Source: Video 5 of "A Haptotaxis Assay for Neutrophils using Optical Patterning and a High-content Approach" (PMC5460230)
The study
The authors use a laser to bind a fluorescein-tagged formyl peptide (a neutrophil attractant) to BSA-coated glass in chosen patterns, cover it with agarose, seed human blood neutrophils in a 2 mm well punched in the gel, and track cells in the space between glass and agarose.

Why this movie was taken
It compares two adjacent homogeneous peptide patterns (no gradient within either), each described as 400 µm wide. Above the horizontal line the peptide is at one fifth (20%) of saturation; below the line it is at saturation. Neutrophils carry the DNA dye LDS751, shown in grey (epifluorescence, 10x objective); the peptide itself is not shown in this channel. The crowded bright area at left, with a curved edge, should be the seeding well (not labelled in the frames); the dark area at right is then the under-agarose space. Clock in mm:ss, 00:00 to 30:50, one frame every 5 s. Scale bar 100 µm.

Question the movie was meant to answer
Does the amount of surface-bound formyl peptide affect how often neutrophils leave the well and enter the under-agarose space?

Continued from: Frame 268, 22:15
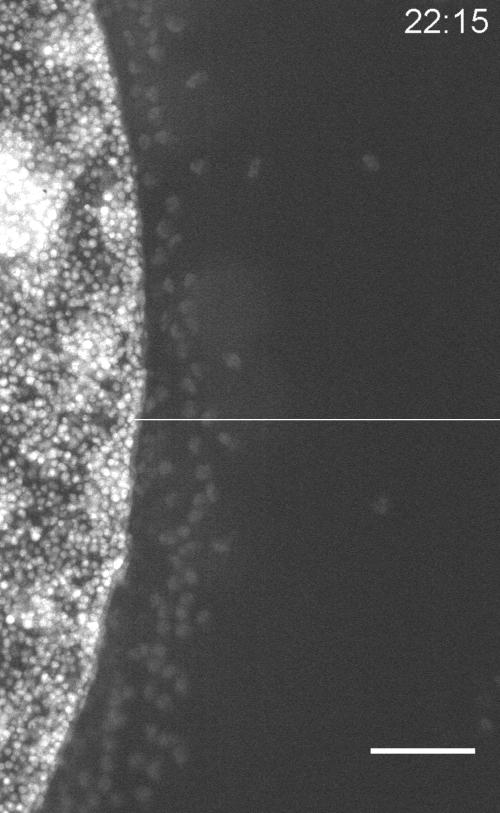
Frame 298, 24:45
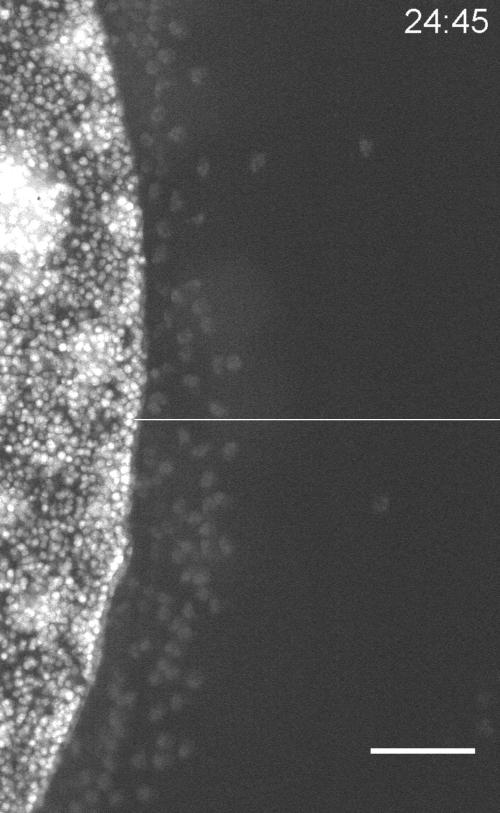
The neutrophils under the gel still move in independent bouts, on both peptide densities, so 20% peptide supports vigorous crawling once cells are inside. One 20%-side nucleus leaves its neighbours and travels about 25-30 µm outward and away from the line, with about 10 µm of that in the last 25 s. Nearer the line, another bursts about 15 µm between 22:40 and 23:05, then stops beside the stalled outer cell. Contact or LTB4 could have halted it, though earlier pairs separated again.

The nucleus lingering at the line backs off about 13 µm outward on the 20% side, further evidence against a strong pull from the ligand step. The farthest 20%-side cell elongates and runs about 15 µm away from the line, then stalls, probably as its new front fades.

Several nuclei at the saturated margin gain about 10-17 µm. Their band remains fuller, but the 20% side is now catching up: it rises from roughly 36 to 46 nuclei while the saturated side rises from 58 to 64. Saturation therefore gave an earlier rush of entry rather than a lasting higher rate. The thinned patch inside the well partly refills, easing my concern about unequal supply.

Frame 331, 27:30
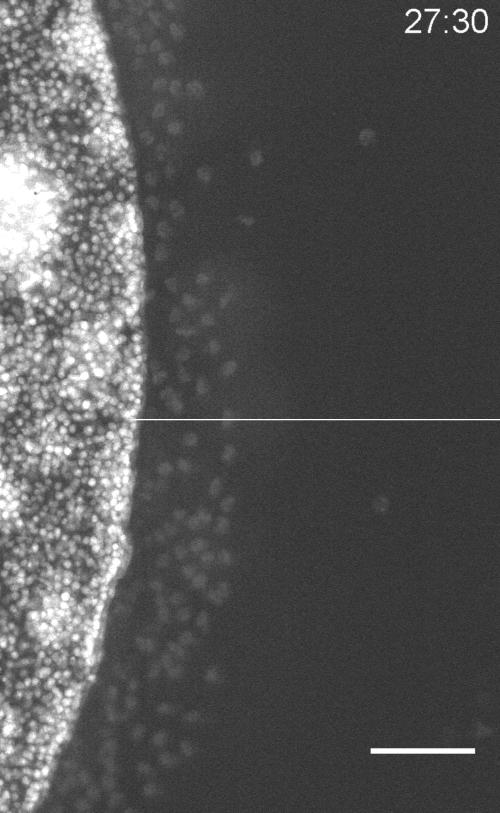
Under the gel, one neutrophil on 20% peptide now shows what a stable front can do without a gradient. Probably the runner from 24:45, it crawls about 45 µm almost straight outward in 165 s, near 16 µm/min with no long stall, its nucleus mostly elongated along its path. FPR1-driven Rac and actin activity at the front, with myosin at the rear, probably sustains this polarity. Reduced ligand therefore does not prevent fast, persistent migration, although one cell cannot compare speeds.

Most others stay slow. The farthest 20%-side cell drifts about 10 µm away from the line and its neighbour barely moves. The nucleus that backed off returns to the line and lingers, again without a clear crossing.

On saturating peptide, one nucleus low in the band gains about 17 µm outward, while most at the margin shift 10 µm or less. That band remains fuller, and although the outermost nuclei just above the line reach nearly as far, many more saturated-side nuclei lie beyond 40 µm from the edge (roughly 46 against 18). Saturation thus goes with both more entrants and a band farther out, but that band formed earlier, so faster travel does not follow.

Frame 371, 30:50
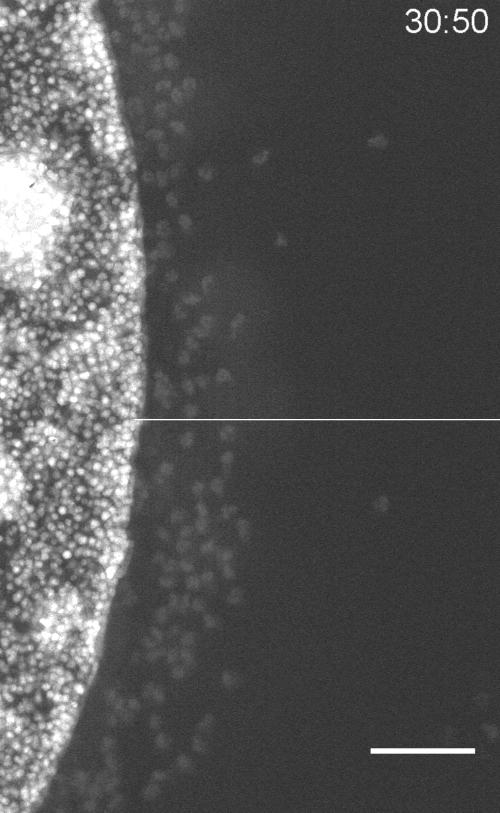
Saturating peptide ends the movie with the fuller band of entrants, roughly 70 nuclei against 50, so more bound ligand plausibly raises entry, perhaps through stronger FPR1-driven fronts or grip. Still, 20% peptide also drew many cells in, and the 100 µm stretches directly either side of the line hold equal numbers. One well without replicates cannot exclude differences in gel sealing or cell supply.

The ligand again does not set a shared direction. The 20%-side runner moves about 10 µm outward, nearly stalls around 28:30, then heads outward and toward the line, covering roughly 38 µm in all at a reduced 11 µm/min. Probably its front faltered and re-formed. Nearer the well, another 20%-side nucleus travels about 25 µm, mainly toward the line, much of it between 28:35 and 29:45.

The nucleus lingering at the line now slips about 15 µm onto saturating peptide, so the step does not block crossing. Its long hesitation makes strong haptotaxis unlikely.

Several outer saturated-side nuclei gain about 15 µm, while the distant one stays still, so dose does not guarantee migration.

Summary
Human neutrophils can sense bound formyl peptide through FPR1, known from other work to drive actin growth at the front and myosin contraction at the rear. To leave the well, each cell must gain traction on the glass and squeeze its nucleus beneath agarose.

Few cells had entered at 00:00. By 05:15 scattered cells crawled on both patterns, and more nuclei had cleared the saturated edge (roughly 27 against 15). The gap widened to about 44 against 24 at 12:30, then narrowed in proportion as entry on 20% peptide continued, ending near 70 against 50 at 30:50. The farthest mobile cells stalled, turned or reversed (05:15-16:00), at up to about 16 µm/min, as expected when fronts collapse and re-form without a gradient. Net advance of the bands stayed slow because bouts alternated with pauses.

Lower peptide did not prevent fast migration: one 20%-side cell ran about 45 µm by 27:30. Cells hesitated at the line or crossed slowly, so strong haptotaxis was not evident.

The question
Partly answered, and the answer is probably yes, chiefly early on. From similarly crowded edges of similar length, more neutrophils came to occupy the under-agarose space on saturating peptide. The difference appeared between about 04:00 and 07:00, peaked near twofold around 11:00-14:00 and was about 1.4-fold at the end. Saturated-side entry then slowed while 20%-side entry stayed steady. Saturated-side nuclei also ended farther out (typically 54 µm from the edge against 36 µm), but short-step crawling speeds were similar, so earlier entry or crowding may explain that.

Several things limit the answer. A few cells already stood outside the saturated edge at 00:00. The 100 µm stretches directly either side of the line held equal numbers at 12:30 and 30:50, and entry varied along each edge, with one sparse stretch on the 20% side. The frames show net accumulation, and blurred nuclei make counts approximate. In the paper's companion movie of soluble peptide, some cells also enter toward vehicle alone, so entry itself needs no peptide gradient. One well, without peptide-free or swapped patterns, cannot exclude uneven gel sealing or cell supply.

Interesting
First, the saturated-side band partly pulls away from the well, leaving a sparse strip behind it at 30:50 that was about twice as occupied at 12:30. Entry may slow as FPR1 desensitises, or cells may strip peptide and create their own outward gradient. The strip and the slowing are fairly clear; the cause is a guess. Imaging fluorescein before and after passage, and adding fresh cells, would test it.

Second, a bright patch inside the well grows and intensifies from 00:00 to 30:50 while the rest of the well dims slightly. Similar bright clumps form in the well of the paper's haptotaxis movie, so this is not a quirk of one preparation. Neutrophils may be clustering through LTB4, which drives swarming elsewhere (PMC7372224), or dying cells may take up more dye. Confidence is low, because piled cells or focus could contribute. Confocal imaging, a viability dye and LTB4-receptor blockade would separate these.

Third, a distant saturated-side cell hardly moves from 05:15 to 30:50, while a 20%-side cell runs. Cells may differ in viability, adhesion or receptor level. The contrast is clear but rests on few cells. Tracking many cells with actin, FPR1 and viability labels would test it.

